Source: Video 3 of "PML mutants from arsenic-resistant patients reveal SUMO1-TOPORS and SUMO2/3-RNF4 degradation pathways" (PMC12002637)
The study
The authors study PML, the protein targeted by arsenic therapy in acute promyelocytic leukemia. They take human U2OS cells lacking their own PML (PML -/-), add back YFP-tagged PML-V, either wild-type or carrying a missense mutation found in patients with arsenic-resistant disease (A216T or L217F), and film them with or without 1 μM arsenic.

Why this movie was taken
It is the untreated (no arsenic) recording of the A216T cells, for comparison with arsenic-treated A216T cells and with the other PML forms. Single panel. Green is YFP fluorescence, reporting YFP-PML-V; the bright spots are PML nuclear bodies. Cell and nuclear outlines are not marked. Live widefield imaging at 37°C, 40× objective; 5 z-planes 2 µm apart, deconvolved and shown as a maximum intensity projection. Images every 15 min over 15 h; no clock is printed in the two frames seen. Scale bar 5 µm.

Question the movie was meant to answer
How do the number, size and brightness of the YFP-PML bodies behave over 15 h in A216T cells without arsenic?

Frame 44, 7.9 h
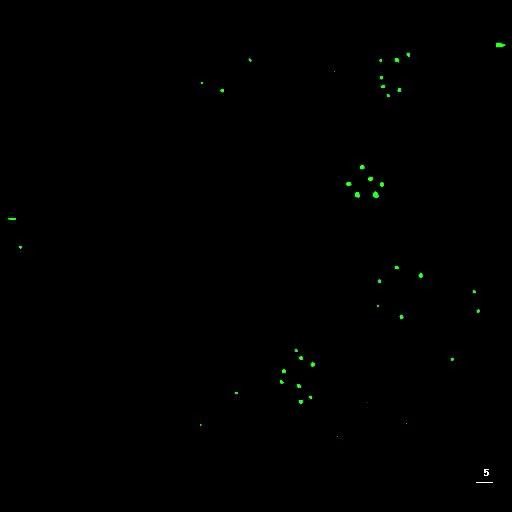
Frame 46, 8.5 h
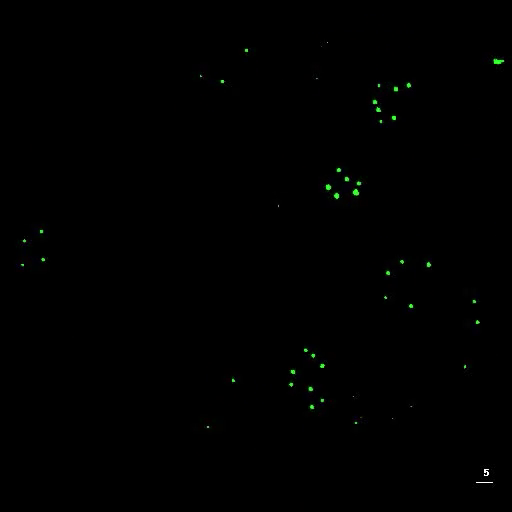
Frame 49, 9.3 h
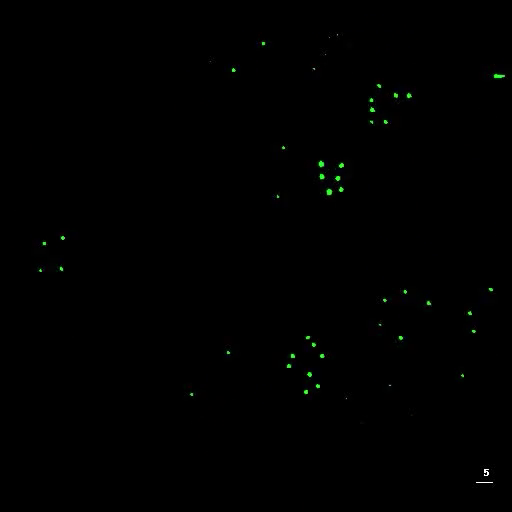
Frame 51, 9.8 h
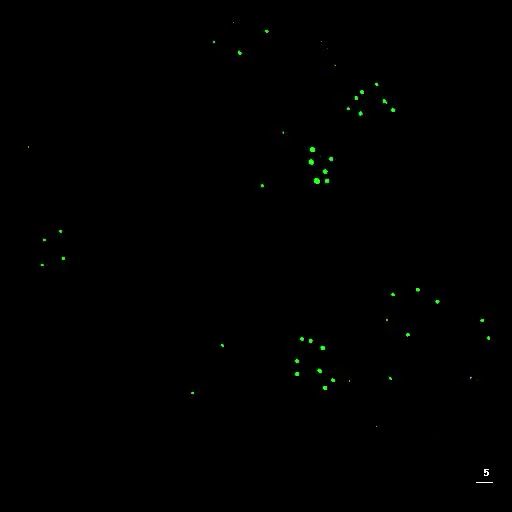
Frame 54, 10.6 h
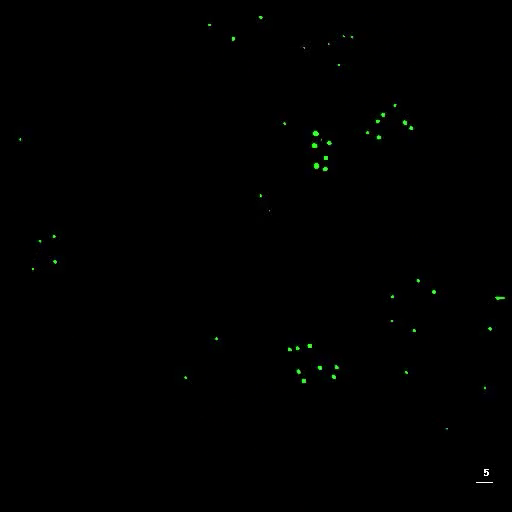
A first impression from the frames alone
Two mirrored two-body sets arise where one group gathered and vanished: candidate sister nuclei rebuilding PML bodies in step. Seen: the dim central group gives way to one brighter body at 6.8 h, which is displaced at 7.1 h and lost by 7.6 h. By 9.0 h two single small bodies lie nearby, one above the other, and they move apart from about 15-17 µm to about 25 µm at 10.9 h. The notes did not link what follows: each then gains one fainter companion, the lower one from about 10.6 h and the upper one by about 12.0 h. At 13.1 h there are two pairs, each spaced about 6 µm and roughly mirror images. Known: PML bodies aggregate in mitotic U2OS cells and are rebuilt in daughter nuclei. Inference: these are two sisters, each starting with one inherited or first-formed body and adding a second later. Duplicated frames make the true delay shorter than the labels suggest. Lineage was not followed, and companions near the detection limit could come from refocusing.

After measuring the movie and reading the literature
A dividing cell probably rebuilds its PML bodies
In one untreated A216T cell, a nucleus with four or five faint PML spots lost them for three images, then two sets, one spot each at first, appeared around the same place and moved apart; ordinary cell division is the best explanation, but no DNA or brightfield image proves it.

The decisive tests, a DNA marker or brightfield through the gap, cannot be run on this file. What follows is one event in one cell.

The first reader saw the dim central nucleus of the untreated A216T movie lose its PML bodies and two small sets arise nearby. That is real. Four to five bodies persist to frame 39, two remain at 40, one at 41, none at 43-45. A faint body appears at 46 and two at 48, which part from about 15 to 24 µm along a steady axis, then lie about 18 µm apart by frame 69. Neighbouring nuclei stay visible, so the field did not lose focus.

The two bodies probably mark two nuclei. Their distance changed by 34 px, which only 3% of pairs starting under 45 px match; but among pairs starting 45-70 px apart, as these do, 33% match, so the test favours rather than proves it. The gap is four distinct images, about an hour at the stated interval; duplicated frames make the printed hours unreliable.

Three of four other movies opened hold one clear event each. In A216T with arsenic, six bodies become two large clumps, nearly vanish and return as two sets. In L217F, bright bodies merge, vanish at frame 53 and return as two at 54, later two sets with companions. In WT, large aggregates part. A partial WT event loses its signal without recovery by frame 20. I infer division at about 80%. Against it in this cell: clumping is a one-image rise, the lineage is broken by three blank images, and summed signal returns to only about 70% at the median, with threefold swings.

The finer claim fails. The lower companion leads by four images, both companions flicker, the lower set gains a third spot, and the upper set is invisible at frame 61. Only 1 of 3 control events begins with one body per set. Display clipping or refocusing is enough to explain it.

The source paper plots population averages (Fig. 1), and the passages and review history searched say nothing about division. The biology is known: PML bodies merge in mitotic U2OS cells and are regenerated in G1, with inherited versus new origin disputed. What remains is a modest lead: A216T, a B-box 2 mutant, clumped strongly in 1 of 2 A216T events, the arsenic-treated one, whereas zinc-disrupting B-box 2 mutants reportedly do not. The archived brightfield images would settle the lineage.

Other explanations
1. One nucleus left focus and returned: about 11%. For: spots flicker with focus, the parent's bodies already spanned about 19 µm, later separation falls back to about 18 µm, and 33% of pairs starting 45-70 px apart change as much. Against: 24.5 µm peak separation, steady axis, later spots in two clusters.
2. Two unrelated nuclei came into view after the parent left: about 8%. For: three blank images, no lineage, faint first body. Against: both appear within about 1 h, around the lost group, with similar brightness, and no donor group is lost nearby.
3. Compression or duplicate-frame artefact: about 1% for the two sets, which persist over some 15 distinct images; but serious for companion times, because background is clipped to zero.
4. One body first, second body in step, as a rule: not supported. Lower companion leads by 4 images, lower set reaches three, upper companion is intermittent; 1 of 3 control events starts with one body per set. Detection threshold or refocusing is sufficient.

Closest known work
Nearest opened: PMC6721746, PML Bodies in Mitosis (passages read). Same: in U2OS cells GFP-PML-IV forms motile mitotic accumulations that merge into fewer, larger bodies, with nuclear bodies regenerated in G1; inherited versus de novo origin is disputed. Differs: PML-IV, VI, I or endogenous PML, not A216T PML-V. It says zinc-disrupting B-box 2 mutations of PML-I abolish the mitotic aggregates. Left as new: only the A216T case.
PMC5980967 (passages read): describes Chen et al. 2008, mitotic accumulations trapped in new nuclei with many bodies formed de novo.
PMC2854101 (searched, no match); PMC10005898 (searched, no match). PMC11354524 (not opened, abstract only): PML bodies in mouse oocyte division. Original Dellaire and Chen papers not opened.

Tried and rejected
Field-wide focus loss at frames 43-45: rejected, neighbours remain. Stage drift making the separation: rejected, median steps are 0-7 px. Frame 70 as a late time point: rejected, copy of frame 58. Step count of bodies per daughter: rejected, companions flicker. My earlier statement that signal recovers to 80-90%: withdrawn, the median is about 70% with 2045-6106 scatter. Exact YFP conservation: not testable on clipped, deconvolved display.

